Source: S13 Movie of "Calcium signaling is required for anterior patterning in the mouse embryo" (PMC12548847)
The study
The authors image cytosolic calcium in living mouse embryos from E0.5 to E5.5 and test what calcium signalling does at E5.5. At E5.5 the embryo is an egg cylinder: the epiblast abuts the proximally located extraembryonic ectoderm, and a single-layered visceral endoderm surrounds both.

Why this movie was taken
It is part of the description of untreated embryos, filming a near-full volume rather than one optical section. The embryo is GCaMP6f:mTmG, in culture. Left panel: membrane-tdTomato (grey, cell outlines) merged with the calcium sensor GCaMP6f (blue-purple to magenta and red, brighter when calcium rises). Right panel: GCaMP6f alone. Each frame is a maximum intensity projection; 26 frames, clock 0 to 125 sec. Scale bar 25 µm. Tissues are not labelled.

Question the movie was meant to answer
Where and when does cytosolic calcium change across the embryo's tissues, and how are any changes arranged in space and time?

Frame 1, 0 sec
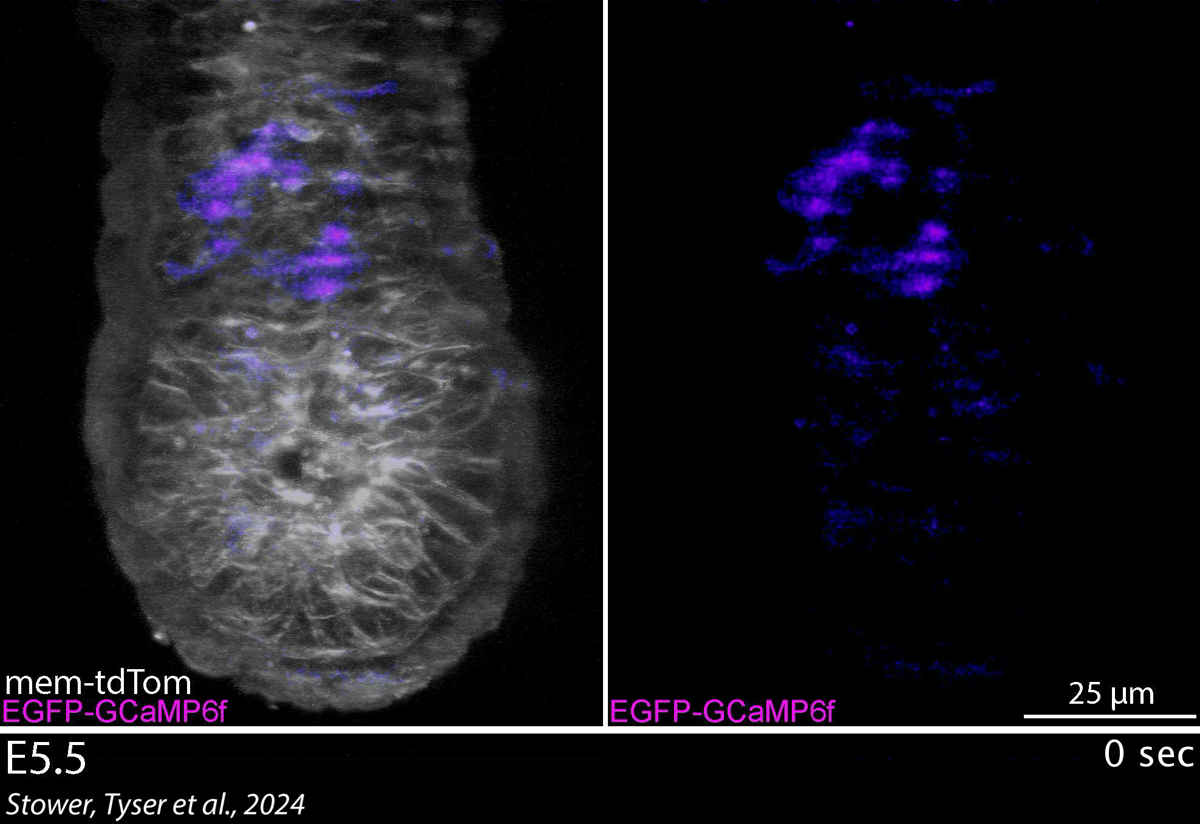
This E5.5 mouse egg cylinder is two tissues inside a thin sleeve. Distally, epiblast cells stretch radially, their membrane-tdTomato outlines converging on a small dark space about 5 µm across. At this stage a lumen opens where the apical ends of a radial epiblast meet [PMC3991392], so the space may be the young proamniotic cavity; because tdTomato marks only membranes, it could equally be the interior of one rounded cell. Proximally lies the extraembryonic ectoderm, and the paler, scalloped outer layer is visceral endoderm.

In animal cells generally, pumps keep resting cytosolic calcium near 100 nM by pushing it into the ER or out of the cell. Opening of IP3 receptors or plasma-membrane channels lets it surge for seconds to minutes, and gap junctions can pass the signal to neighbours. GCaMP6f brightens as its calmodulin domain binds calcium, so filming nearly the whole volume every 5 s or so asks which tissues signal, and whether cells fire alone or in concert.

At the start, calcium is unevenly distributed. Two irregular patches, each apparently spanning several cells, have high GCaMP6f signal just proximal to the epiblast, probably in extraembryonic ectoderm, although the projection could place overlying visceral endoderm there. The epiblast shows only faint, scattered signal, and the outer endoderm is almost dark, suggesting low calcium. One frame cannot tell a transient from steadily raised calcium or uneven sensor expression; the coming frames can.

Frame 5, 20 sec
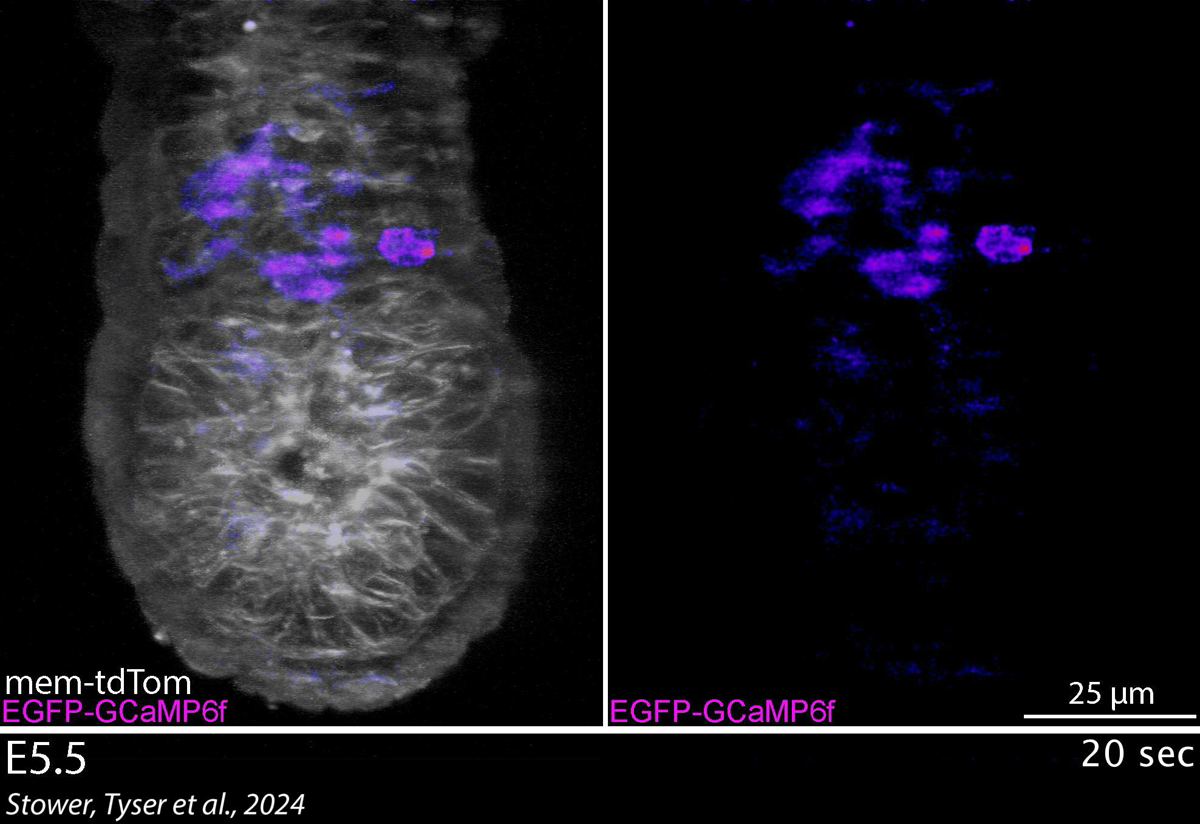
One cell just proximal to the epiblast has fired a calcium transient. It was almost dark at the start, showed faint speckle at 10 s, filled with GCaMP6f signal by 15 s and is brighter still at 20 s. A rise within one or two sampling steps fits channels opening, probably IP3 receptors emptying the ER, and is far too fast for new sensor synthesis. The signal fills a compact body about 8 µm across, with a hotspot on its outer side that could be a release site or simply thicker cytoplasm. Faint flecks nearer the embryo's edge preceded it, too weak to establish a wave.

By 20 s calcium also rises in part of the lower patch, probably a second cell. Dimmer space separates the two, so independent firing and a shared trigger both remain possible. The upper patch changes little, favouring sustained calcium or high sensor expression there. The epiblast stays quiet. The firing cell is probably extraembryonic ectoderm, though overlying endoderm remains possible.

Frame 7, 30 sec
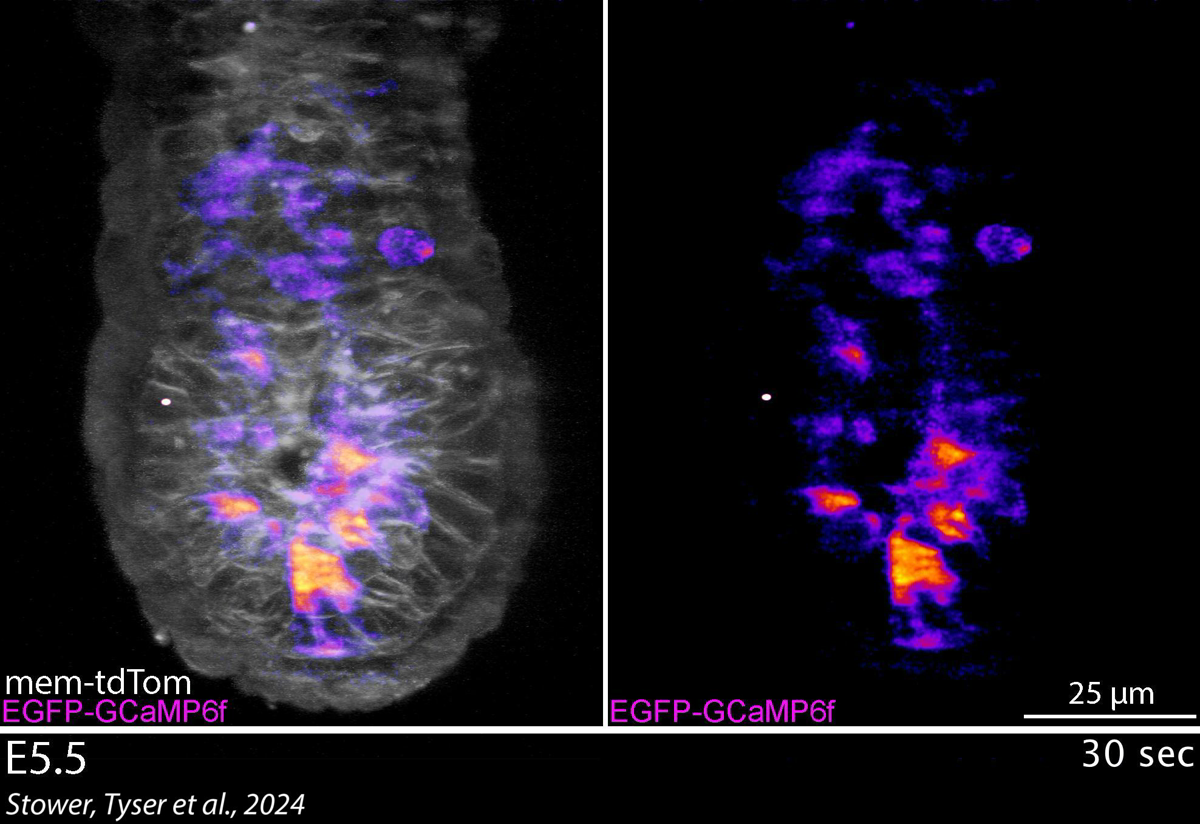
Epiblast calcium has surged in many cells within 10 s, a multicellular event unlike the single-cell transient proximally. The tissue was nearly silent at 20 s. By 25 s a few foci had lit beside and just distal to the central dark space, near where radial epiblast cells should have their apical ends. By 30 s those foci have brightened, a narrow streak has become a block about 10 µm across, and weaker signal extends toward the distal, basal edge. A cell on the other side of the dark space also fires, as does one nearer the extraembryonic border. The dark space itself is still silent.

Such near-synchrony suggests coupled cells, perhaps through gap-junction passage of IP3 or calcium, or extracellular ATP. The straight edge of the block suggests a cell boundary, with dark neighbours not yet recruited or refractory. Separate foci argue against one smooth wavefront, though the projection may hide links in depth. No endoderm cell over these foci brightened beforehand, so nothing here shows a trigger from the outer layer.

The extraembryonic transient is fading slightly, with no clear path from it to the epiblast foci. The outer endoderm remains mostly dark.

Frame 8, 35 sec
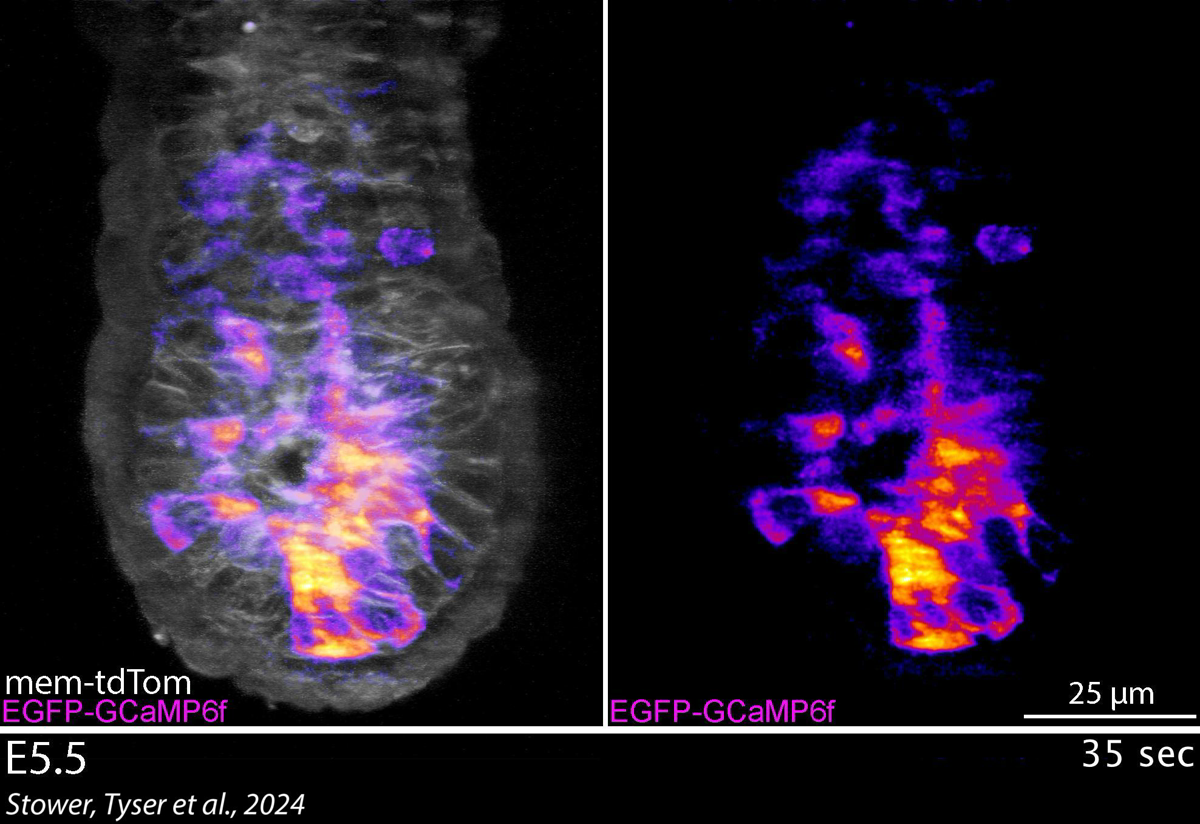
Calcium release is now sweeping through individual epiblast cells from their apical ends toward their basal ends while recruiting more cells. The clearest case lies across the central dark space from the bright block: a cell lit only at its inner, apical end at 30 s now has GCaMP6f signal curving around a dark oval to its basal tip, roughly 9 µm in 5 s, or about 2 µm/s. That suits regenerative release, each opened IP3 receptor sensitising the next, better than diffusion alone.

The dark ovals, up to about 8 µm long, are probably nuclei lacking sensor, so the gap basal to the bright block was probably nuclear rather than a silent neighbour, as I allowed earlier. Signal now rings it and fills the basal edge.

The separate foci have merged in projection, and a streak reaches the extraembryonic border, either epiblast spread or cells at another depth. The block's sharp side still abuts quiet cells, so recruitment is selective, and the dark space at the centre of the radial cells also stays silent. The extraembryonic transient keeps fading, and the outer endoderm stays dark.

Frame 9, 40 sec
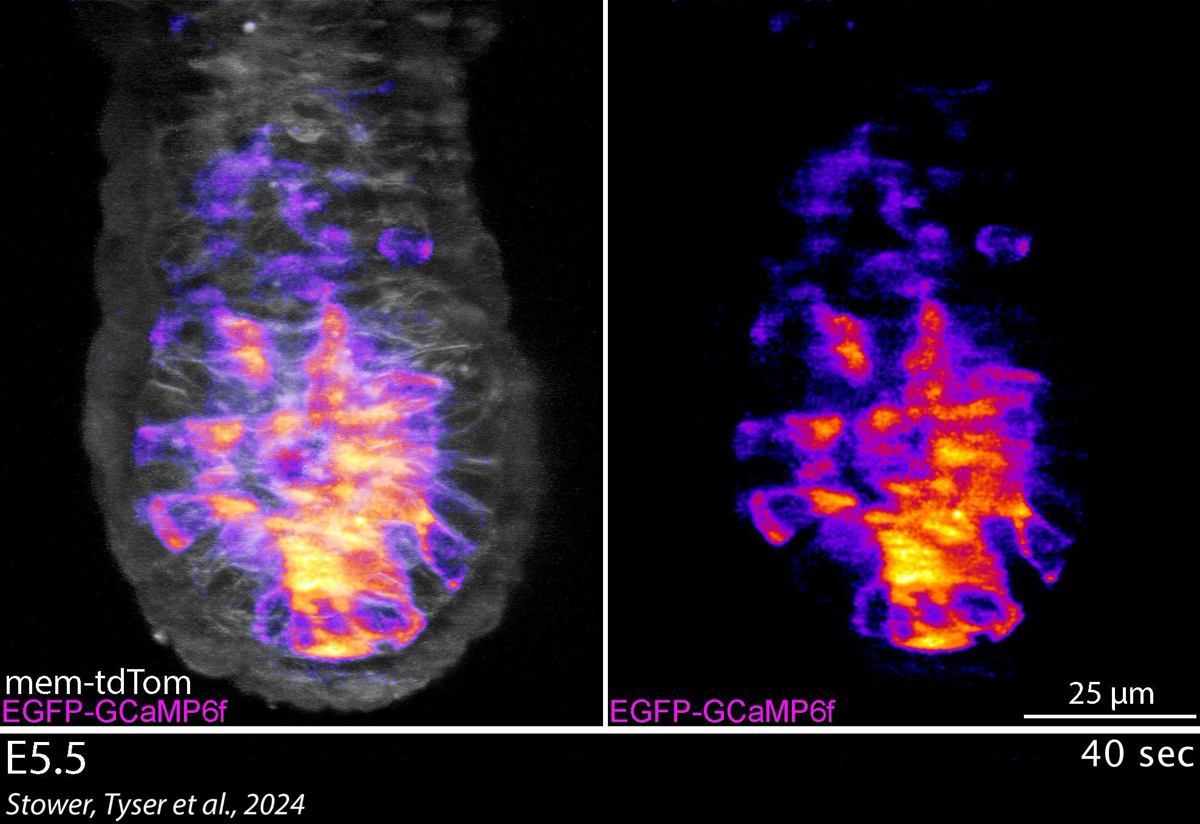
The epiblast calcium event is still growing: new cells join while those that fired first stay high, so release still outpaces clearance by the calcium pumps. A neighbour on the sharp side of the bright block, quiet at 35 s, now has GCaMP6f signal ringing its probable nucleus at its basal end. That edge therefore marked a delay, rather than a cell unable to respond. Its apical half shows little signal, so the trigger may have crossed laterally from the block, though projection could hide an apical start.

On the opposite side, radial cells fill outward, and a second cell there now lights to its basal end. Signal also appears for the first time across the membrane-poor dark space at the centre of the radial cells. The sensor is intracellular, so either cells lie in front of or behind a lumen there, or the space is the interior of a late-firing cell and not the cavity.

The streak at the extraembryonic border brightens, but extraembryonic cells beyond it do not surge, and the earlier transient there has dimmed to a rim. The outer endoderm stays mostly dark, so the response remains largely confined to epiblast, perhaps reflecting weak coupling between tissues.

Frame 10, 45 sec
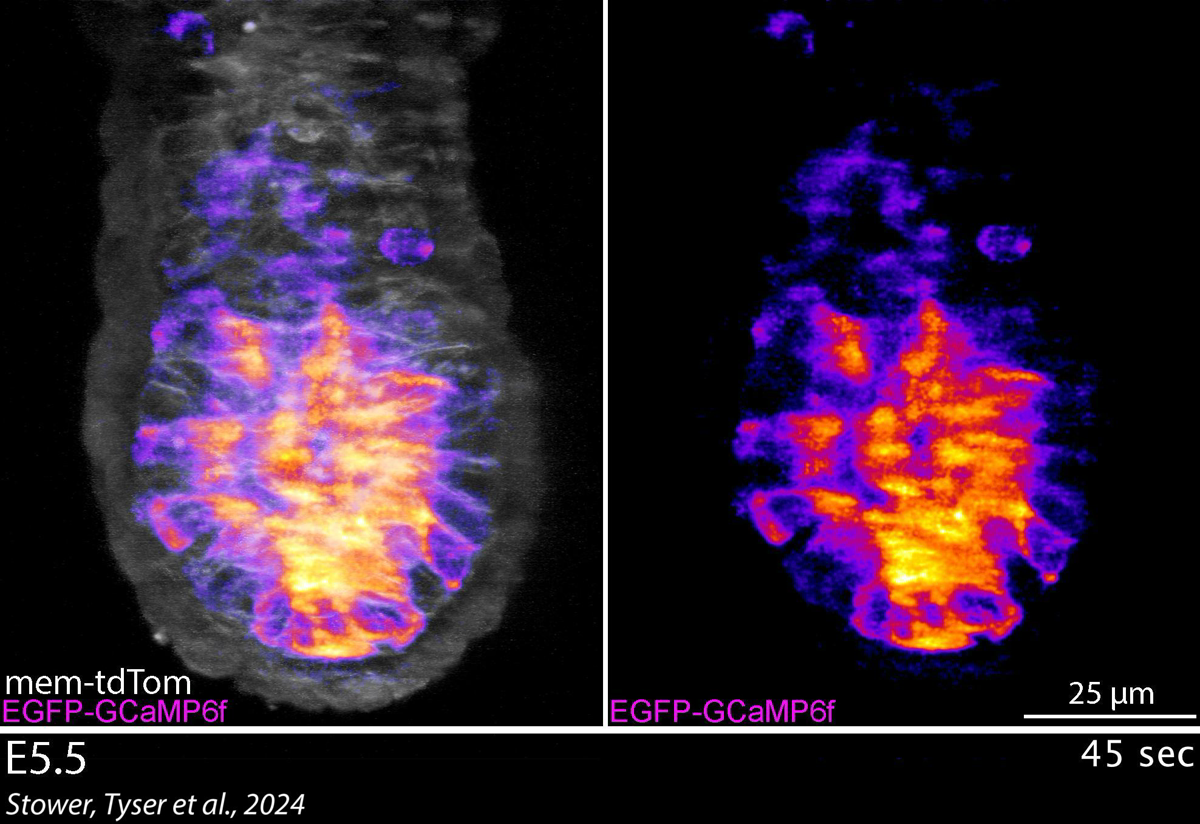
The epiblast event is now deepening as well as spreading. The steepest rise is in a body lying over the central dark space, quiet at 35 s and now nearly as bright as the first responders; it started about 10 s after the distal block. Signal fills the space itself at nearly the level around it, which makes the interior of a cell more likely than an open lumen. A smaller, darker gap persists just beside it and may be the lumen, or a cell that has not fired. The radial cells already firing stay high, so calcium entry or release still matches or exceeds removal by the pumps.

Recruitment continues more weakly at the edges: faint signal reaches toward the basal ends of several lateral cells, and dim signal appears beside the bright block. These cells may be late responders with smaller rises, although out-of-focus light from bright neighbours could contribute.

Far proximally, about 40 µm from the epiblast, a cell that was barely visible at 40 s now shows a bright crescent of calcium, perhaps cytoplasm around a nucleus. Little changes between it and the epiblast, favouring an independent transient in extraembryonic ectoderm or overlying endoderm. The earlier extraembryonic transient has stopped fading clearly, which fits slow clearance. Most endoderm remains dark.

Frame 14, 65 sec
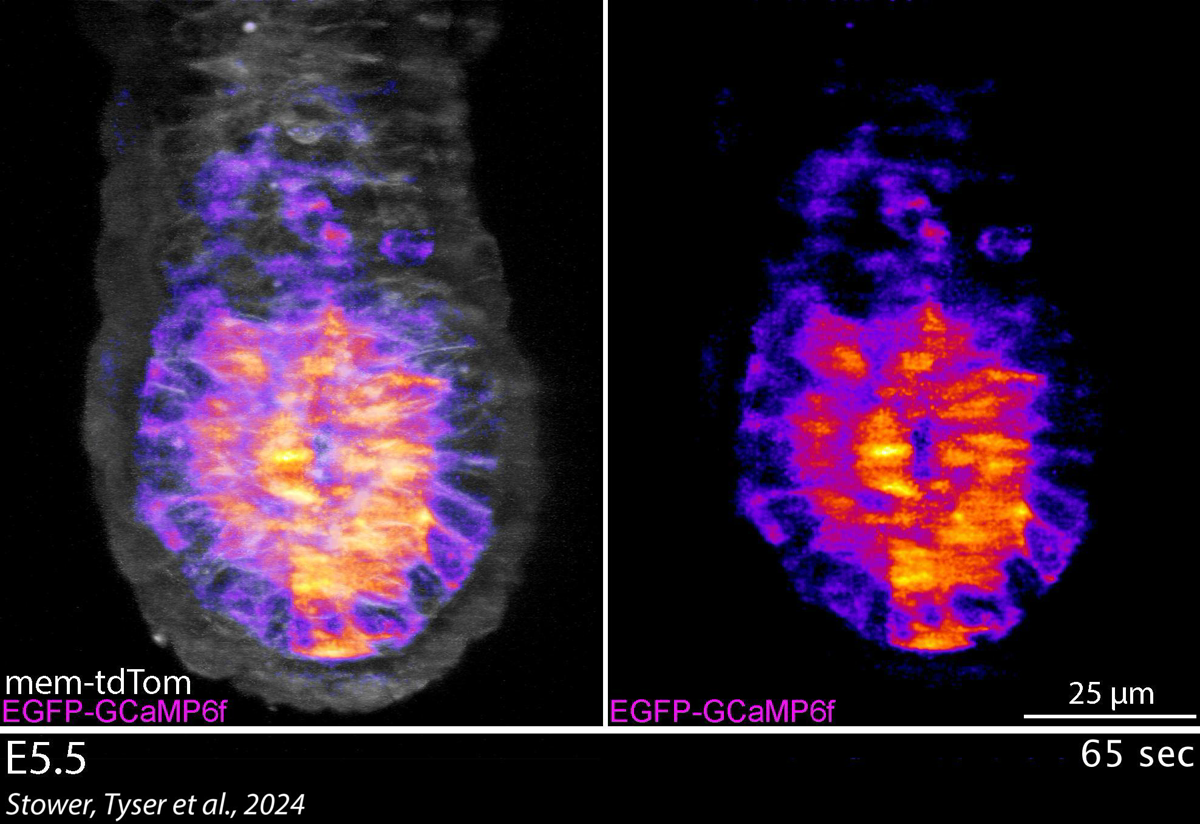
The epiblast has passed its peak and moved into slow recovery, with recruitment already finished. The last quiet lateral cells joined by about 55 s, filling the gaps between early responders with weaker GCaMP6f signal that outlines dark nuclei; this supports late, smaller rises over scattered light. Mean epiblast signal peaked at about 55 s and has since fallen by roughly a fifth.

The distal block, among the first to fire, dims from about 50 s, as do lateral cells' basal tips. Calcium there rose within about 10 s but remains high 20 s later, which suggests that release is waning while SERCA and plasma-membrane pumps clear it slowly; sensor unbinding adds only a little lag. The later-firing body over the central dark space peaks at about 55 s and is still high, so recovery is staggered. A GCaMP6f-poor slit runs beside it and could be the true lumen.

The far proximal transient fades from 55 s and is gone by 65 s, lasting about 20 s, so a lone cell can recover faster than the epiblast. Two small extraembryonic foci brighten, perhaps independently. A faint lateral endoderm signal beside the epiblast has grown since about 45 s, too weak to call spread.

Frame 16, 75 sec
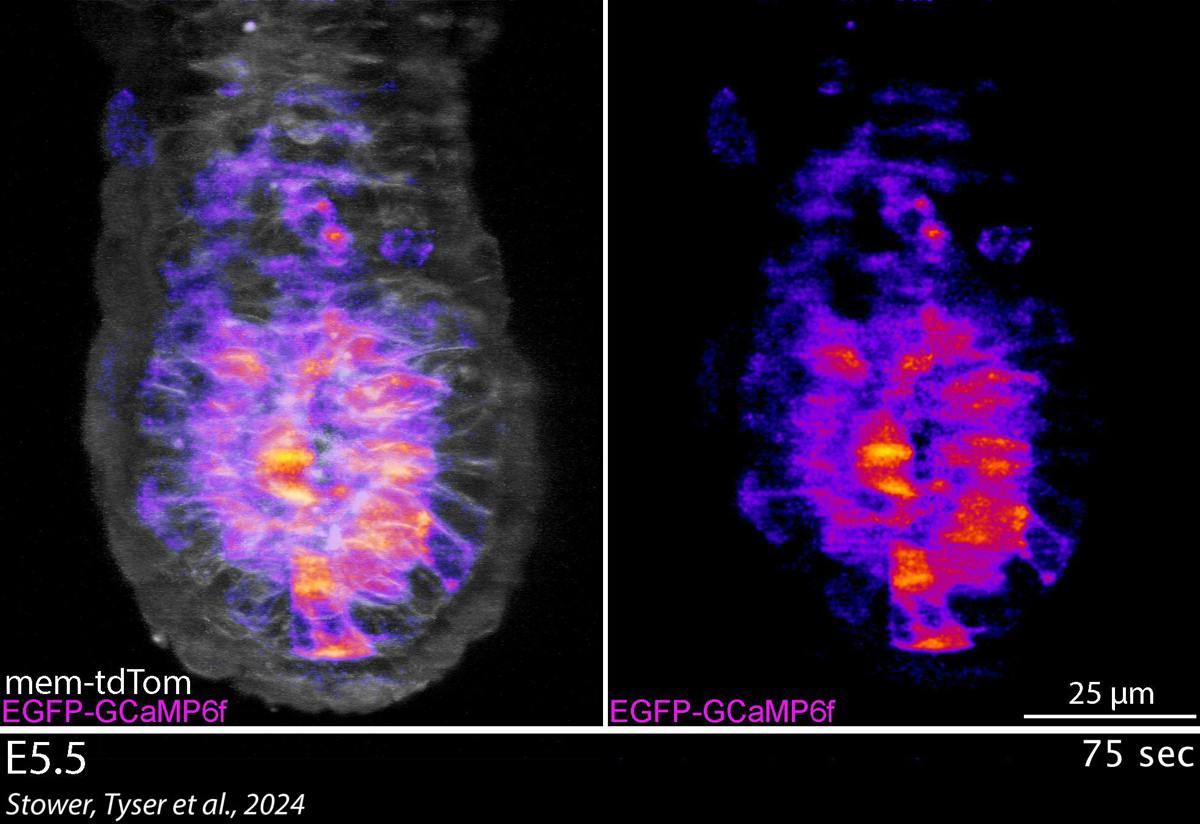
The epiblast is clearing calcium across nearly the whole tissue, now faster than any remaining release can supply it. GCaMP6f signal falls at both 70 and 75 s while the extraembryonic patches hold or widen slightly, so bleaching is an unlikely cause. Many lateral cells that responded late and weakly are already back near darkness at their basal ends, probably because a small rise needs little pumping to return to rest.

Clearance varies from cell to cell. A pair of bright streaks on the two edges of the central dark space, with signal across the space between them, stays highest, and the early-firing distal block still stands out, its straight edge sharpening as its neighbours fade. The streaks' late start may explain part of their lead, but the block fired first and is still bright, so firing order alone does not set recovery; differences in release, pump capacity or sensor level could.

A visceral endoderm cell now appears to start its own transient. At the embryo's outer edge, about 25 µm proximal to the epiblast, speckle first seen at 65 s becomes a patch roughly 7 by 11 µm by 75 s. Dark endoderm between it and the epiblast favours independent firing over spread.

